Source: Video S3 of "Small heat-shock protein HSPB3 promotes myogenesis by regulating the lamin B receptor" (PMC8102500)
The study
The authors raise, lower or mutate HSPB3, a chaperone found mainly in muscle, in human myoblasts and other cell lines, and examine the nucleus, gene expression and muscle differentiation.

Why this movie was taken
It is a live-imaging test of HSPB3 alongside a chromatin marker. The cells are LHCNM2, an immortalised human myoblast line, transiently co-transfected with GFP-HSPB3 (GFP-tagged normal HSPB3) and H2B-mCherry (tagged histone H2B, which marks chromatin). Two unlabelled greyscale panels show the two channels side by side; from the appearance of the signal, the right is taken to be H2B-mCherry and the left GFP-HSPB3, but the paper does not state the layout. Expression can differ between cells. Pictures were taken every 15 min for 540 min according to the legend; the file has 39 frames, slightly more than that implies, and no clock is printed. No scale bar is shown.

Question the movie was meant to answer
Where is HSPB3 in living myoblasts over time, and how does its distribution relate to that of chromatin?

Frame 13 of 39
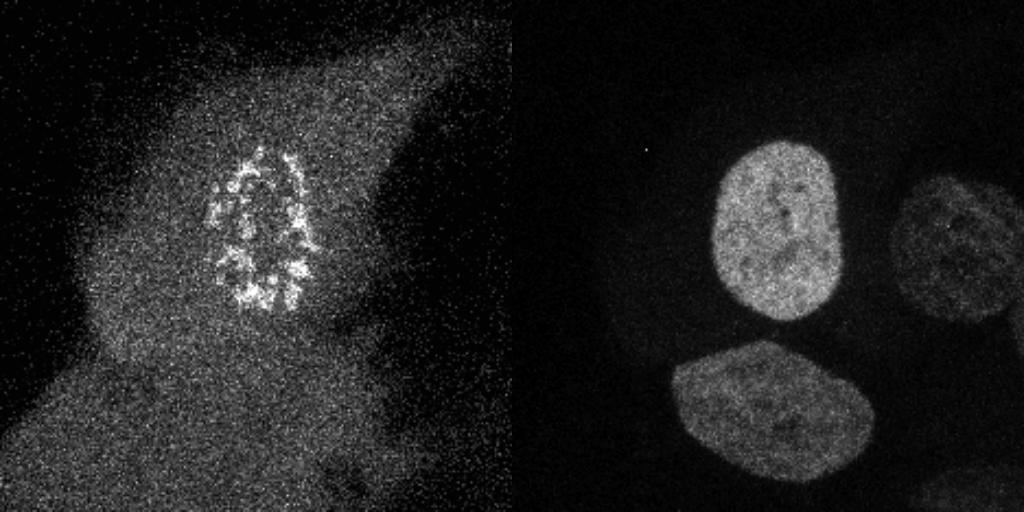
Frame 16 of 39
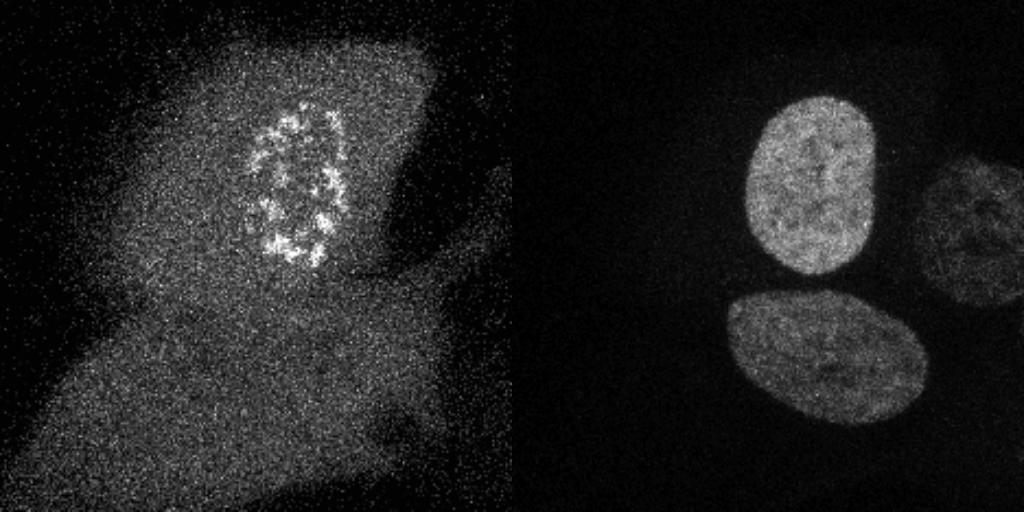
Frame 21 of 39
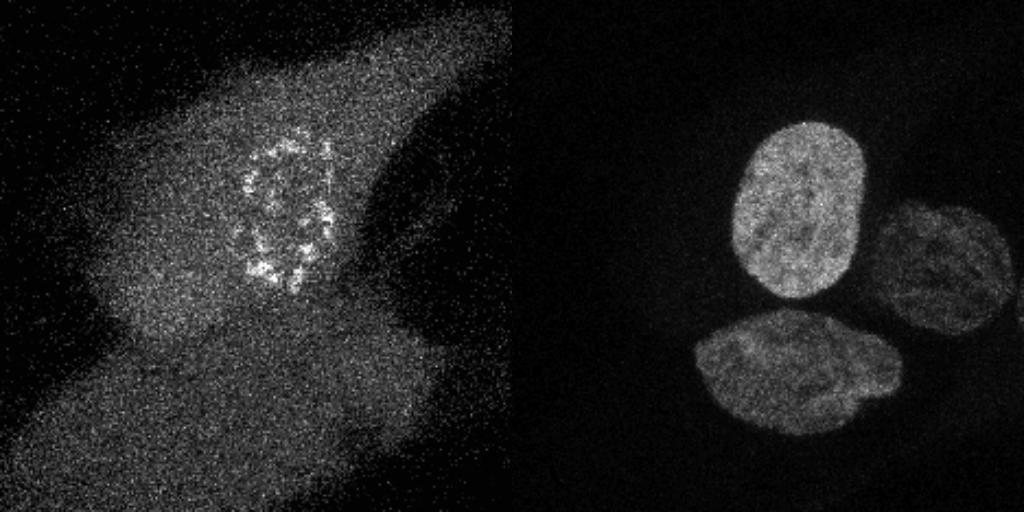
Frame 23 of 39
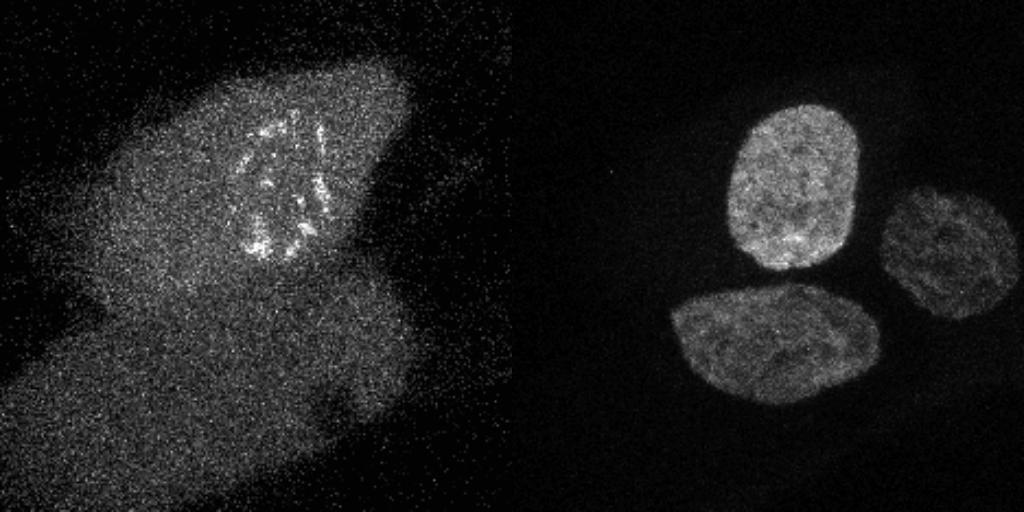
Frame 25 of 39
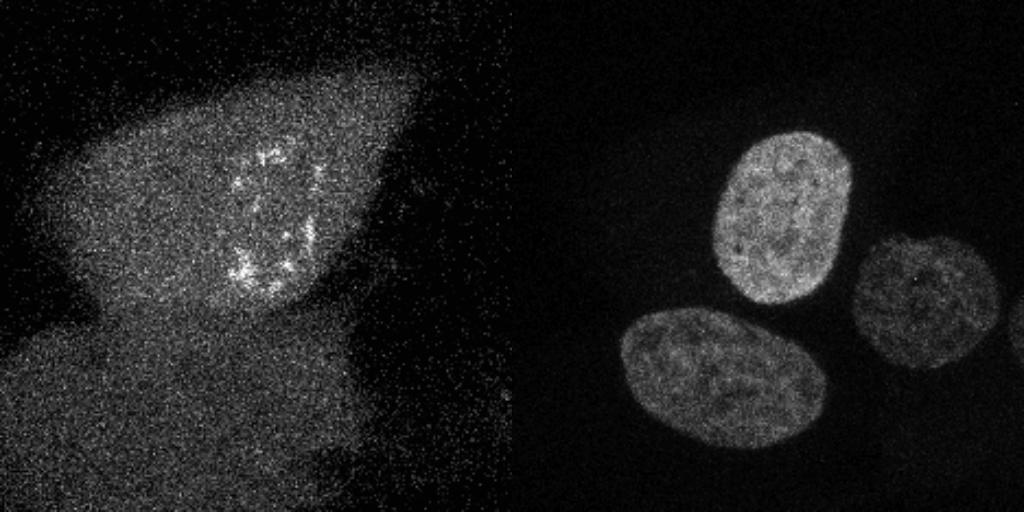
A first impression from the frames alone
The H2B landmarks of frames 9-15 seem to return in frames 35-39, but the HSPB3 patches do not, which argues against a focal-plane explanation. Seen in frames: in frames 9-15 the main nucleus has a column of small H2B-poor holes above its centre, a central hole and a broad H2B-poor area in the lower third. In frames 18-30 this layout blurs and different holes, along the left side, become prominent. In frames 35-39 the upper column, central hole and broad lower area are visible again, with a similar upright outline and flat right side. HSPB3 patches are abundant in the first period and absent in the last. Inference: if this is the same chromatin layout, the optical section has come back to about the same nuclear depth, so the assemblies have gone from a level that once held many. The notes left a new optical plane open as an explanation, and this comparison weakens it. It also suggests that the broad H2B-poor area is an old structure coming back into view, not new chromatin rearrangement.

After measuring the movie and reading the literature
HSPB3 patches fade while chromatin landmarks stay visible
In one filmed muscle-cell nucleus, clusters of the chaperone HSPB3 fade almost completely while the main chromatin landmarks stay in view, which makes a changed focal plane less likely, and the authors had already noted that such clusters dissolve in myoblasts.

First, what was not tested or came out against the idea. Only a z-stack can show whether HSPB3 patches persist above or below the imaged plane, and none exists. The evidence is one nucleus of one movie. The reader's own refutation test was met: registered early and late H2B patterns (r=0.48) match no better than early-middle (0.51) or middle-late (0.56), at three spatial scales. H2B edge width does not go back to its early value either.

What is seen is a landscape that never really left. Five H2B-poor holes remain detectable in every period, four at nearly steady depth, while one upper hole shallows and recovers and two left-side holes come and go. There is a modest rebound of the upper-half pattern, 0.47 to 0.61, robust to where the line is drawn but absent in frame 35. The lower half shows little (0.50 to 0.52). Similarity otherwise decays smoothly with time.

The reader suggested that the broad H2B-poor area is an old structure returning. It is old: the area darkest in frames 9-15 stays dark all through. But it did not need to return, and it spreads beyond its former extent after about frame 30. My earlier statement that it deepened steadily from the start was a selection effect and is withdrawn. Tilt, nucleolar change and chromatin movement cannot be separated.

The reader's conclusion, that focal change is weakened as an explanation, survives on different grounds. Landmarks persist and the nuclear section changes by about 5%, while patch contrast at matched positions falls from 2.2 to 1.05, and patch area from a peak of 0.59 to 0.00. The fall begins after an early rise, and a few patches are lost late. Bleaching alone should not remove the contrast, though a neighbouring cell also dims by about a third. What happens to the protein is untested: nuclear GFP falls overall, so export, degradation and bleaching all remain possible.

The other two movies are HeLa, where condensates grow, so patch loss repeats in 0 of 2. That contrast is the paper's own: its Fig. S3D legend says myoblast condensates 'touch one another, fuse, and then dissolve', and S3E says HeLa condensates grow. Fig. 6A shows HeLa condensates partly mobile. A review calls HSPB2-HSPB3 assemblies reversible, and stable bulk chromosome form in interphase is known.

The biology is therefore already in the source paper. What remains is a single-nucleus measurement making a focus artefact less likely, plus a correction: the landmarks mostly persisted, with a partial return in the upper half.

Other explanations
1. Patches left the imaged plane (about 10%). For: one section; edge width changes and stays changed; transient holes show the section or chromatin did shift. Against: five holes persist, area nearly constant, ring and interior patches all fade gradually.
2. Bleaching as main cause (about 5%). For: the lower cell's GFP also falls (nucleus 70 to 46, about a third, frames 8-37) and H2B falls about 6-9%. Against: with little background, bleaching dims patches and surroundings alike, yet their ratio falls from 2.2 to 1.05. It may still contribute to the overall dimming.
3. Plane left in frames 18-30 and fully returned, as the reader proposes (about 5-10%). For: upper-half rebound, small mask-overlap rebound in the lower area. Against: whole-nucleus correlations at three scales; persistent holes mean the layout never left; edge width.
4. Upper-half rebound is chance or frame-quality variation (about 15%). For: one nucleus, five late frames, frame 35 lacks it, overlapping references are not independent. Against: robust to split line and to masking the obvious holes.

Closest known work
Nearest: PMC8102500 (opened; the source). Same cell line and GFP-HSPB3; already reports that myoblast condensates dissolve (Fig. S3D legend). What is left as new: a per-frame measurement over the 39-frame movie and an H2B-landmark check against focus, in one nucleus.
PMC13287201 (opened; 2026 review): HSPB2-HSPB3 assemblies are reversible with stoichiometry and HSPB3-rich condensates are suggested to be transient in differentiation; no landmark test. PMC2903487 (opened in part): bulk form of living interphase chromosomes changes only incrementally, consistent with slow H2B drift here; no HSPB3. PMC8913478 (opened in part): review of HSPB2/HSPB3; no dissolution in the passages read.

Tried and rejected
Rejected my own first claim that the lower H2B-poor area deepens progressively through the movie: region picked from late frames. Masks from other periods and a fixed threshold show flat, then late spread. Masks from frames 1-7 lighten from 0.78 to 0.86 and partly recover to 0.81, again against it.
The first hole-depth null included the holes' own neighbourhoods and could not tell the lower-band hole from random spots (5th percentile -0.33); the persistence test with spots away from the holes replaced it. 
Lower cell: faint nuclear patches in frames 1-5 then gone, but it is cut by the frame edge, so not counted as a second case. 
S2's rising nuclear cv shows that contrast measure responds to visible condensate growth; it is not a positive control for loss. Residual 1.14-1.15 at held-out late positions was also 1.12 in early frames, so it is not surviving patches in particular.

